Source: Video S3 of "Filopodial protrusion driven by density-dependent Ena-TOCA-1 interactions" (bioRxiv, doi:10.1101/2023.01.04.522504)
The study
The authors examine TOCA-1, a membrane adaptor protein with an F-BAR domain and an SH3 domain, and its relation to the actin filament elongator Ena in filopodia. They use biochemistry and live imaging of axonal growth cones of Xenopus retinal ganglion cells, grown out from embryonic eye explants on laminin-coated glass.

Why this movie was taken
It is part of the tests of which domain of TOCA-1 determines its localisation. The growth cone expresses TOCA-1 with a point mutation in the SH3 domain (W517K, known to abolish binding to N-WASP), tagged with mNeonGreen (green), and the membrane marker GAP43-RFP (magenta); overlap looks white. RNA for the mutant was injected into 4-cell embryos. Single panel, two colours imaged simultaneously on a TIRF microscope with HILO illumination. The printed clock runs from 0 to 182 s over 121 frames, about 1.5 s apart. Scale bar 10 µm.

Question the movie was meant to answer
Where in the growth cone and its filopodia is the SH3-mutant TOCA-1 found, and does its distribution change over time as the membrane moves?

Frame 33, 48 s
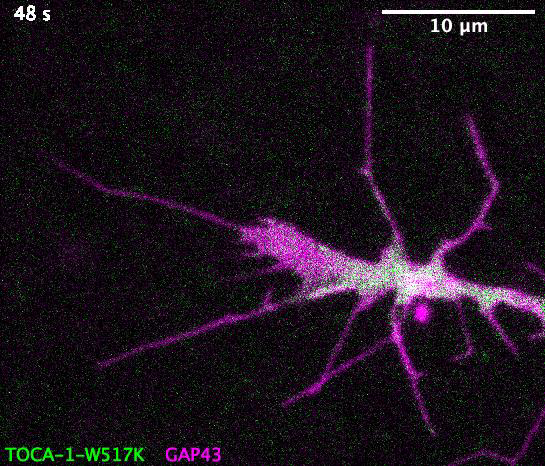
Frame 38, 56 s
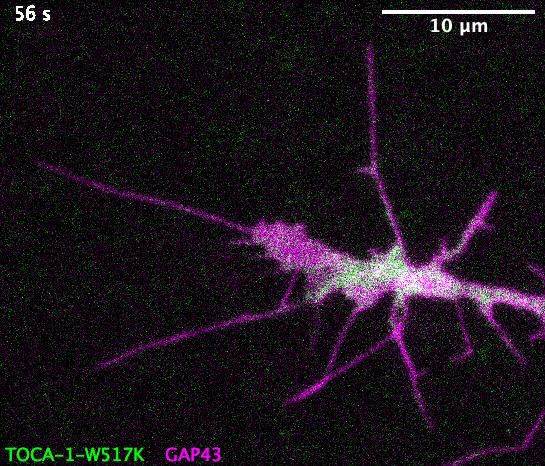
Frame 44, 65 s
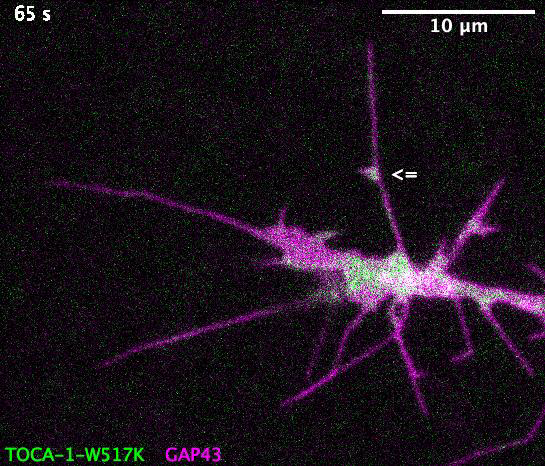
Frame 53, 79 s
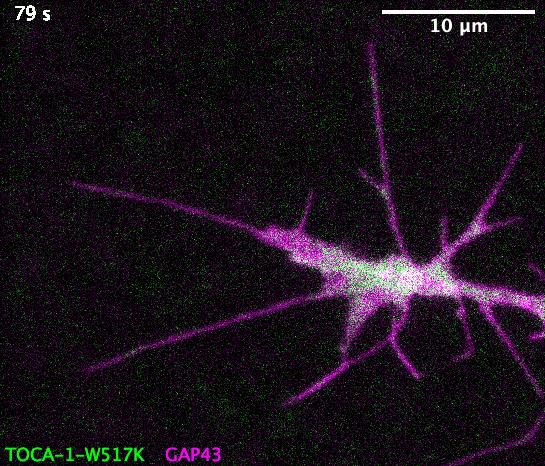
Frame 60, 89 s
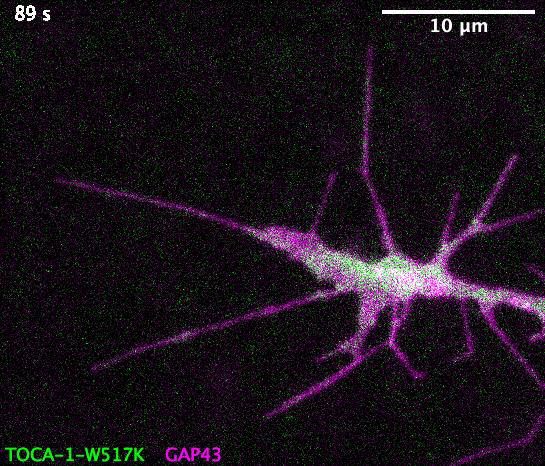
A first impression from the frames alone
TOCA-1-W517K gathers at a branch before and beyond its membrane web, without a working SH3 domain. Seen and measured in the notes: from about 53 s the mutant rises roughly threefold at the junction by 65 s, while GAP43 rises about 40%. It stays near twice the shaft level to 79 s, after the web has thinned to a twig and GAP43 has returned to its earlier level, and it fades by 85 s. It also moves rearward with the branch point. Inference: the F-BAR domain, or F-BAR plus the neighbouring disordered region, may be enough for transient binding at a saddle-shaped branch neck, with SH3 partners needed for stable or tip localisation. A local bulge of cytoplasm is the main alternative, because GAP43 does not report volume.

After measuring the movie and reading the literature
Mutant adaptor brightens briefly at a filopodium branch
In one growth cone, a membrane adaptor with a disabled SH3 domain brightens for about half a minute where a filopodium sprouts a side twig; the authors mark and report this themselves, and the movie cannot separate weak membrane binding from a small local bulge of cytoplasm.

A filopodium rising from the growth cone briefly puts out a side twig, and the angle between them fills with a small web. The SH3-mutant TOCA-1 brightens there: one clear event at one fork in one cell. With the junction placed on the GAP43 peak and the authors' arrow masked, green rises from 27 to 93 between frames 30-35 and 43-46 while GAP43 rises from 91 to 132. The first reader's numbers hold. Green moves with the fork about 2 um down the shaft. At frames 51-54 GAP43 is back to 92 but green is still 59, and this mismatch survives disc radii from 3 to 9 px. Against that, a small web is still visible and the whole shaft has become greener, so in a wide integration the fork is only 1.2 times the shaft's ratio. A weaker episode recurs at the same site at frames 106-111.

The cause is untested. No soluble volume marker or membrane-binding-dead mutant exists in these data, and Fig. 3's mNG-alone control is not shown at forks. For a volume effect: green scales with GAP43 to the power 1.8 +/- 0.3, without lag, and the fork's peak ratio, 0.70, is about the growth-cone body's, 0.69. Against it: the slope fails at a second fork (0.5 +/- 0.6), green varies from 48 to 10 late on while GAP43 is 77 to 92, and 0 of 70 other thin points with similar GAP43 reach a ratio of 0.65. That last result reverses my earlier comparison, which had picked up white overlay text. A thicker bulge could still explain all but the slope. I put volume as main cause at about 0.5, SH3-independent binding at 0.25, and dimerisation with endogenous TOCA-1, the authors' later explanation, at 0.2. The saddle-neck idea is not resolved.

The source paper already has the finding. The arrow is the authors'; the legend says 'transient enrichment to sites of swollen and curved membrane'; the text says 'weak enrichment ... at swellings'; the Discussion likens it to ARHGAP44. Fig. 2C shows a matching event, green at 6 s and absent at 0 and 12 s, and arrows one site for F-BAR alone. SH3-independent recruitment of relatives is in print.

What remains is a time course and a mismatch at equal membrane signal, from one fork without a volume control. Low interest.

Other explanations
(a) Weak SH3-independent membrane binding at curved or swollen sites (F-BAR with or without the adjacent linker), about 0.25 as main cause. For: hysteresis at equal GAP43, greener than thin processes (0 of 70), F-BAR-only construct has one arrowed site of moderate enrichment (Fig. 2C). Against: ratio does not clearly exceed the body; saddle shape is not resolved; F-BAR-only enrichment could equally be volume.

(b) Mutant recruited by dimerising with endogenous, SH3-competent TOCA-1, about 0.2. For: the published version attributes residual mutant localisation to this; the F-BAR is the dimerisation domain (Fig. 1A). Against: diffuse signal, whereas wild type forms puncta. Green peaks above 1.5x body: 63 of 335 wild type, 9 of 176 mutant (different display scaling). 'Without a working SH3 domain' is established for the construct (Fig. 1C: W517K pulls down no Ena or VASP), not for the complex in cells.

(c) Arrow, display or focus artefact, under 0.05: arrow masked, event spans over 20 frames, GAP43 shape agrees.

(d) Bleed-through, under 0.02: Fig. S2D finds almost no cross-excitation (mScarlet-Ena) and green is not proportional to GAP43.

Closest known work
Nearest: PMC11006392 (published version of the source, J Cell Sci 2024; passages opened). Same mutant and Movie 3; mutant puncta 'more diffuse and transient', mutant present in 52% of filopodia (64% wild type), remainder attributed to heterodimerisation with endogenous TOCA-1. Left as new: only the time course and the mismatch at equal GAP43 at one fork.

PMC4381785 (Galic 2014; passages opened): curvature-sensing N-BAR protein ArhGAP44 recruited to inward-deformed membrane at nodes that seed dendritic filopodia. Same: BAR protein at transient nodes. Differs: N-BAR, dendrites; some of its movies include a cytosolic reference.

PMC7649350 (FBP17; passages opened): the disordered region beside the F-BAR senses curvature much better than F-BAR alone; FBP17 lacking HR1 and SH3 still joins cortical waves. Differs: no filopodial fork.

PMC6549137 (CIP4/FBP17 in neurons; passages opened): SH3-deleted CIP4 still peripheral; a linker polybasic region is needed for membrane binding. Differs: not TOCA-1.

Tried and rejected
- First thin-structure comparison and first wild-type/mutant peak comparison: contaminated by white overlay text; discarded and rerun.
- Volume-like slope at the second fork: not reproduced (0.5 +/- 0.6); counts against the volume reading.
- Lag between green and GAP43: none resolvable.
- Wild-type fork in S1 as geometric control: GAP43 saturated, fitted slope 7.7 meaningless.
- Bolus travelling from base to fork: none clear in the kymograph.
- Arrow contamination: masked, rise survives.

